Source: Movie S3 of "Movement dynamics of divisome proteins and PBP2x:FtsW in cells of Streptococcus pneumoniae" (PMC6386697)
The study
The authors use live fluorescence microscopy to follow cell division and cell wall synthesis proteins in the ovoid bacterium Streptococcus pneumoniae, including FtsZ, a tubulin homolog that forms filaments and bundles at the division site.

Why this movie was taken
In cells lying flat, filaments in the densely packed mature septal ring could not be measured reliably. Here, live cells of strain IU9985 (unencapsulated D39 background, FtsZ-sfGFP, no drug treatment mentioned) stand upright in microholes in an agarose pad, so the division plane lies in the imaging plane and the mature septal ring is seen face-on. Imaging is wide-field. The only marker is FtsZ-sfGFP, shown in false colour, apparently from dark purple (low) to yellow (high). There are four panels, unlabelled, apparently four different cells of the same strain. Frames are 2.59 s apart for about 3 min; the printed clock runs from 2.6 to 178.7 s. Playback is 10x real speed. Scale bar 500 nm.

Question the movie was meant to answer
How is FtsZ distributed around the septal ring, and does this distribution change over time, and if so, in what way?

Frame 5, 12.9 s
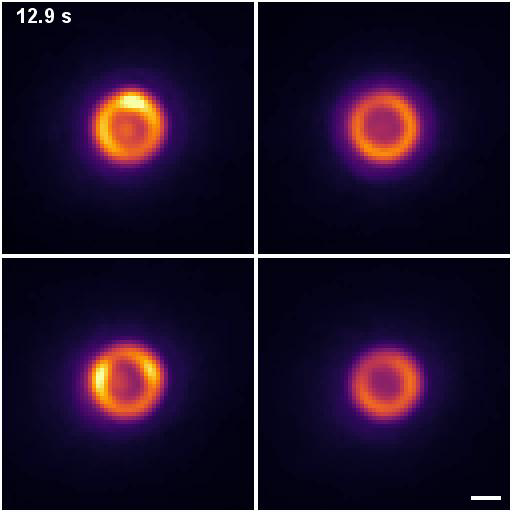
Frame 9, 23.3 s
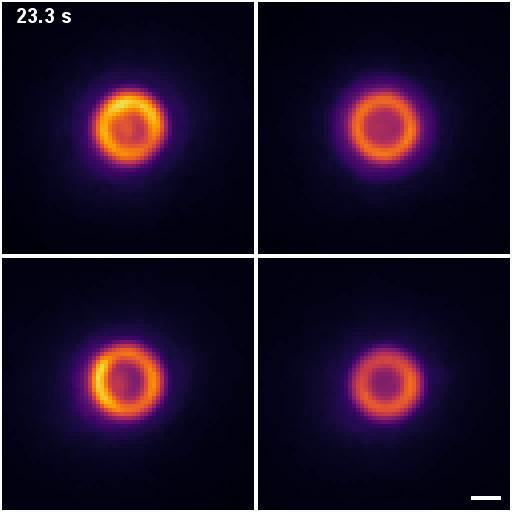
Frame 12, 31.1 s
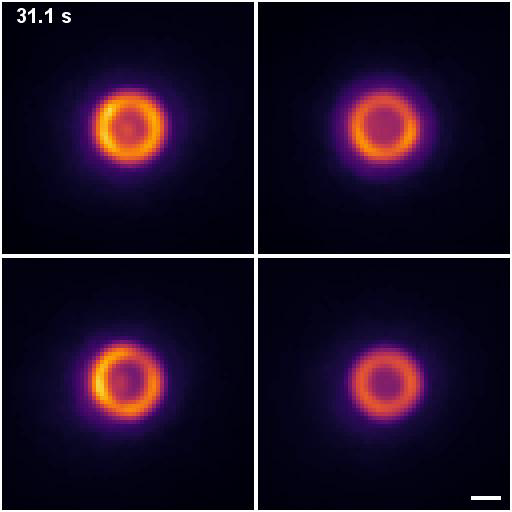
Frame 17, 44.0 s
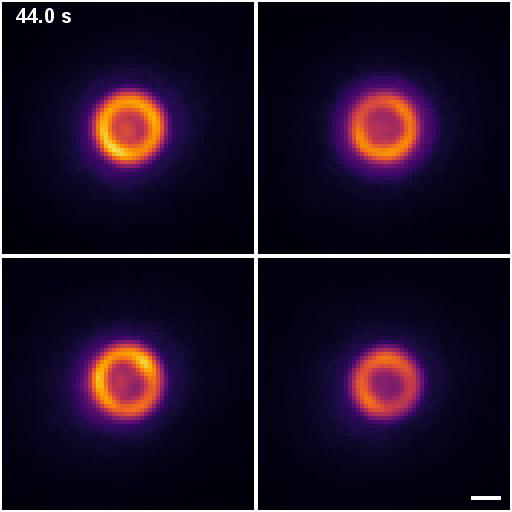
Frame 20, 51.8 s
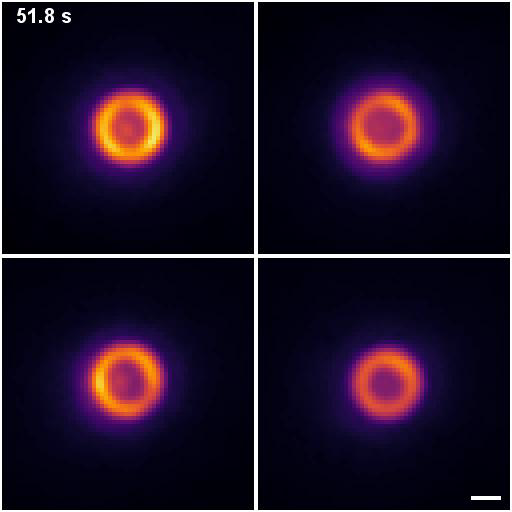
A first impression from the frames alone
Dense FtsZ zone may run the same course round one ring twice, about 90 s apart. Seen in frames: a dense zone appears on one flank at about 10-15 s. Density is then highest at successive positions counterclockwise (upper-left about 26-31 s, lower-left about 41-44 s), and a strong arc follows on the right flank at 57-67 s. A dense zone builds again on the starting flank at about 98-106 s. It passes the upper-left and left flanks at 111-121 s, the lower-left at 132-142 s and the bottom at 148-163 s, and an arc stands on the right/lower-right at 173-179 s. The notes split this into separate local events. By eye, the mean advance of the stepwise parts is roughly 25-35 nm/s. Inference: a ring of about 0.85 µm takes about 90 s to circle at 30 nm/s, so a net filament polarity could carry a slow density wave beneath the faster local gain and loss. Only two passes are visible. The step from lower-left to right near 44-52 s is a jump with no crossing peak, and the last arc also receives a zone moving the opposite way, so chance is a serious alternative.

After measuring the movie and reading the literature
Bright FtsZ zone retraces its path, probably not laps
In one of four upright pneumococci the bright part of the FtsZ division ring passes similar positions twice about 95 s apart, but it cannot be followed all the way round and the pattern is not distinguishable from random two-way movement, although a weak circulating wave cannot be excluded.

FtsZ filaments travel round the division ring by growing at one end and shrinking at the other. The question was whether, in the brightest of four upright pneumococci, a dense zone runs the same circuit twice, as if most filaments pointed one way.

A recording of 179 s holds fewer than two such circuits, so the decisive test cannot be run, and a weak wave would escape the tests used here: the best one detects it only 27% of the time.

The positions listed are real. The brightest zone lies at the top at 8-23 s, the lower left by 44 s and the right at 52-72 s; then again at the top at 93-106 s, the left at 109-119 s, the bottom near 130-163 s and the right at the end. The pattern resembles itself 93-101 s later (autocorrelation about 0.55) and is inverted at 47 s. Recentring changes nothing. The recurrence is seen in 1 of 4 cells.

The circuit cannot be followed. No crest crosses from lower left to right near 47 s, or from right to top between 75 and 93 s. In that second interval the main crest drifts back clockwise while fading, and the last arc moves clockwise. Such reversals are common in simulated rings and do not by themselves exclude a wave.

Direction gives no support. Randomly directed filaments of the published speed and lifetime match its counterclockwise excess 27% of the time and its best circulating path 23-25%. A wave about as strong as a typical focus would give so low a value in only 2.7% of runs. Across the four cells drift is counterclockwise in two and clockwise in two, always far below the 4 degrees per second of a 90 s circuit.

Two results count the other way. The recurrence is rarer in simulation than chance predicts (best-of-four p=0.004-0.04), though surrogates keeping this cell's own slow fluctuations reach it 30% of the time. The upper-right cell's broad crest makes 2.15 counterclockwise turns, just outside the null range, but without recurrence. Slow fluctuation is independently visible: the paper's Fig S7 shows large slow swings in mature rings. Refilling of favoured sites is possible and untested.

The paper prints what appears to be this cell's kymograph in SI Fig S11A and reports bidirectional tracks averaging 515 nm and 17 s. True rotation, about 92 s per turn by my arithmetic, is known for purified FtsZ on flat membranes. I judge ordinary two-way treadmilling with slow local fluctuation most likely, about 75%.

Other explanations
1. Circulating polar density wave, about 90 s per lap, about 10% (weak form mainly). For: oblique autocorrelation ridge; 2.67 um / 30 nm/s = 89 s; best helix period 88 s CCW; recurrence excess; single-cell weakest-lap p=0.03; upper-right cell m=1 turns 2.15 against a null 95th percentile of 2.05, uncorrected for four cells, though its recurrence is 0.0 and its helix 0.70-0.71. Against: helix p=0.23-0.25, untraceable lap, clockwise last arc, no common drift sign.
2. Preferred sites that refill slowly, about 15%. For: -0.56/+0.56 alternation, static crests, recurrence beyond the independent-filament model, other cells favouring sites (LL near 180, UR near 220 deg), and the paper's own slow swings of whole mature rings in TIRF (SI Fig S7A,B; peaks roughly 45-80 s apart by eye). Against: fewer than two cycles; no refilling model was tested.
3. Drift, tilt or focus, under 3%: recentring changes nothing and ring mean is steady. Tilt was not measured directly.
4. Denoising: 11 frames is about 28 s (inferred); it smooths the record but should not create a 95 s recurrence (inference, raw data not available).
Percentages are judgements and overlap at the edges.

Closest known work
Nearest: PMC6386697 (opened, source): same cell and kymograph, short bidirectional tracks, and an explicit reappearance-interval test in other rings. Left as new: only the remark that 1 of 4 mature rings repeats its density pattern at about 95 s.
PMC5979038 (opened, passages): purified FtsZ-YFP-mts rings rotate with near-periodic perimeter intensity, 34 nm/s or 3.9 deg/s (about 92 s per turn, my arithmetic). This is the behaviour proposed here, but on flat bilayers with uniform chirality, not in cells.
PMC8079713 (opened, passages): upright B. subtilis FtsZ-GFP rings, 0-720 deg kymographs, treadmilling with collisions and aggregation; no lap recurrence in passages read.
PMC6917738 (opened, passages): in vitro bundles are polar and parallel; ZapA raises directional persistence. Not a circuit in cells.
PMC10994846 (opened, passages): S. aureus septal enzyme molecules can span the whole circumference in 180 s and some reverse. Enzymes, not FtsZ density.

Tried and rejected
Recentred kymographs: same result. Removing the m=1 mode abolishes the recurrence (0.56 to -0.14 at 98 s), so it is one broad crest. Ring-centroid autocorrelation in S1 gave undefined values and is not used. S1 intensity autocorrelation: 0.052 +/- 0.033 at 80 s, a slight positive bump; 2 of 27 rings exceed 0.3 at 75-100 s against 0 of 27 at 110-135 s, and 12 or 25 of 27 with an injected 80-95 s rhythm of 0.5 or 1 times observed SD. S1 mixes ring stages and TIRF sees part of each ring. Reversal and net turns were tried as evidence against laps and dropped: they do not discriminate. m=1 phase velocity has little power (4-31%). A check failed (import error).

